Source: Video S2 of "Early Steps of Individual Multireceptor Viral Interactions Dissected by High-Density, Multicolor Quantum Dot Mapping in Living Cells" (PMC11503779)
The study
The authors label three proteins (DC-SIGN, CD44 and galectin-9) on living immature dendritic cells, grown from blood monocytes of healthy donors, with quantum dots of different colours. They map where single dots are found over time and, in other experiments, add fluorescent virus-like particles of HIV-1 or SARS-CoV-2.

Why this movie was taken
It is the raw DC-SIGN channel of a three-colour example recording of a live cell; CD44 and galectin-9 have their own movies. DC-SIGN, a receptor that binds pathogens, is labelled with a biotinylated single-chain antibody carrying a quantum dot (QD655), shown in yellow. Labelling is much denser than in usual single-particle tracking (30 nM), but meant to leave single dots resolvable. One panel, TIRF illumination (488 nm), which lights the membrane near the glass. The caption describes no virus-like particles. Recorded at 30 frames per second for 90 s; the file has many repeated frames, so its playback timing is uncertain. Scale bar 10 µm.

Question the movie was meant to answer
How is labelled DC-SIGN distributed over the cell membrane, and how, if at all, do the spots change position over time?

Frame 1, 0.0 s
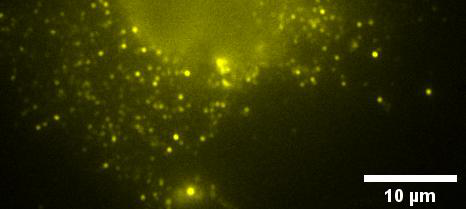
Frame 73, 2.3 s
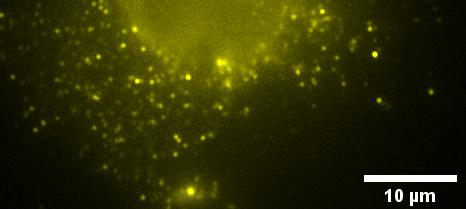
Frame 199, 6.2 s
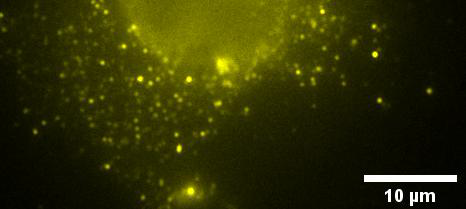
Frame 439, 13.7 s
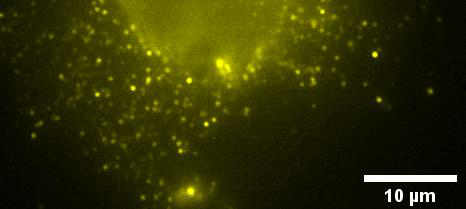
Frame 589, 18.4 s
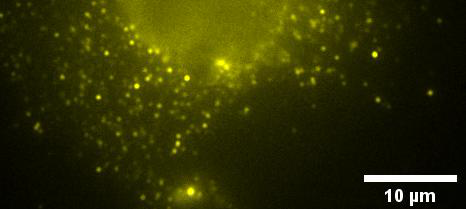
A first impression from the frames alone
Brighter DC-SIGN spots appear slower and longer-lived than dim neighbours in the same membrane. Seen: if its identity is kept, the brightest spot can be followed through all contact-sheet frames and roams only about 1.5 by 3 µm in 90 s. A second bright spot stays within about 1-2 µm from roughly 18 s onward. Dim spots around them reshuffle within seconds. Neither bright spot goes fully dark for long in the sampled frames, as expected if several dots share a spot. Inference: larger receptor assemblies, or receptors crosslinked by multivalent dots, may be corralled or tethered more strongly, which links cluster size to mobility. A strong confound is that bright spots are simply easier to relink.

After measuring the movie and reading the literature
Brighter labelled receptor spots diffuse about twofold slower
In one living dendritic cell, about 20 of the brightest quantum-dot-labelled DC-SIGN tracks wandered roughly half as fast as 483 dim tracks in the same region and rarely went dark; they were slower but not caged, and whether this reflects receptor clusters or clumps made by the label is untested.

Do bright DC-SIGN spots really move less than dim ones, or are they only easier to follow? First the limits. This is one cell. Nothing in the movie calibrates a single dot, and no monovalent label was used, so cluster size and its cause are untested.

The reader's brightest spot is real and continuous: it was linked in all 576 kept frames and roamed 1.68 x 3.01 µm. The second also spans the movie and is slower.

Across the spread membrane, the diffusion coefficient falls from 0.043 µm2/s in dim tracks to 0.014 in the 23 brightest. In tracks of at least 30 frames, the medians are 0.0153 (19 bright) and 0.0339 (483 dim), with overlap. The contrast depends on linking radius: absent at 3 px (8 of 17 bright tracks slower than local dim ones), marginal at 4 px (10 of 16), clear at 6 px (13 of 17) and 8 px (17 of 20). Over all tracks the rank correlation is weak and even positive at 3 px. My reading is that a tight radius truncates fast dim steps. A simulation supports this at 4 and 6 px: equal mobility with motion blur and blinking gave no false slowing, and bright spots slowed to 0.4x looked like the data. It was not run at 3 px. Some bright tracks may be fragments of one object, so the p values are optimistic. Slowing of roughly 1.5-3 fold is the fair statement. Longer lifetime is measured, but detection and blinking produce much of it.

Bright tracks almost never go dark (1 of 17, against 52-56% of dimmer tracks), which suggests several dots per spot; this is inference. Their image width equals that of dim spots. CD44 and galectin-9 spots on the same cell show a similar, weaker trend, so it is not specific to DC-SIGN, and label-made clumps remain as likely as native clusters. The biotin block is a design statement, not a test here. Friction near the glass is a weaker rival, with a small within-track effect in its favour.

Corralling is not supported: the displacement exponent is 0.96 up to 5 s in 17 bright tracks, though one bright spot did look confined by 20 s.

Figure S3 pools diffusion per protein; the text passages, supplement and Figure 1 relate nothing to brightness. Figure 2 was not opened. Slower multi-label clusters are known for ErbB1. Older DC-SIGN mobility papers cited in a check were not read. This is a modest new case of a known kind.

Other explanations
1. Linking and detection bias alone (about 8% for mobility; explains much of the lifetime difference). For: contrast depends on link radius. Against: equal-mobility simulation with motion blur and blinking gives no slowing.
2. Label-made aggregates or crosslinking (about 35%, inside the multi-dot explanation). For: all three labels on this cell show the trend. Against: excess biotin and single-chain antibodies were used to prevent it, a design statement, not a test here.
3. Brightness reports closeness to the glass, with substrate friction (about 20%). For: within tracks, brighter moments have squared steps 0.74-0.88 of dimmer ones, significant in all four classes, though motion blur and localisation error predict this too. Against: too small for the between-track factor; equal spot widths.
4. Location (about 5%). Bright spots sit in brighter background (rho 0.31), but bright (>=1000) is slower in 3 of 3 background bands that contain bright tracks (n=5, 10, 19).
5. Bright single dots on a slow receptor subset, or other (about 7%). Not excluded.
6. Mixed CD44/Gal-9/DC-SIGN assemblies, for most bright spots: not supported. Other-channel signal does not scale with DC-SIGN brightness (CD44 ratio 0.16 dim to 0.04 bright; Gal-9 0.58 to 0.08), with 1-2 px registration and unknown display scaling; a few bright spots do have high ratios.

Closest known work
Nearest opened: PMC3314600 (passages), gold-labelled ErbB1. 15 tracked multi-particle clusters diffuse at 0.0054 vs 0.048 µm2/s for single particles. Same: multi-label clusters slower than singles. Differs: receptor, cell, probe, larger drop; it attributes part of its slow tail to crosslinking by multivalent particles. What is left as new: only the example in DC-SIGN on one dendritic cell, graded by brightness.
PMC5595841 (opened, passages): Qdot-labelled B cell receptor has a median D 35-fold below Fab-Cy3. Not brightness-resolved.
PMC5532264 (opened, passages): reviews DC-SIGN nanoclusters and glycan-restricted diffusion; cites Neumann 2008, Itano 2011, Manzo 2012, Torreno-Pina 2014. Searches for the first and third did not find them; none of the four was read, and they may already hold this relation.
PMC5586345 (opened, passages): resting vs activated MET; cites a factor of 2 between monomer and dimer EGFR diffusion.
PMC10065798 (opened, passages): Siglec-1 nanoclustering and constrained diffusion on dendritic cells; no brightness-mobility relation in the passages read.

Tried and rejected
Linking-free pair-correlation step analysis: background subtraction failed because of spot exclusion (values above 1), so not used. First CD44/Gal-9 photometry lacked registration and was replaced by a check. Checks failed or returned nothing and were rerun as 28 and 29. The all-track rank correlation is weak and changes sign with link radius, reported above as evidence against. Corralling of bright spots as a class was tested and rejected. Frame repetition and drift were tested and excluded. Not done: simulation at 3 px, merging track fragments into unique objects, other cells, Figure 2.

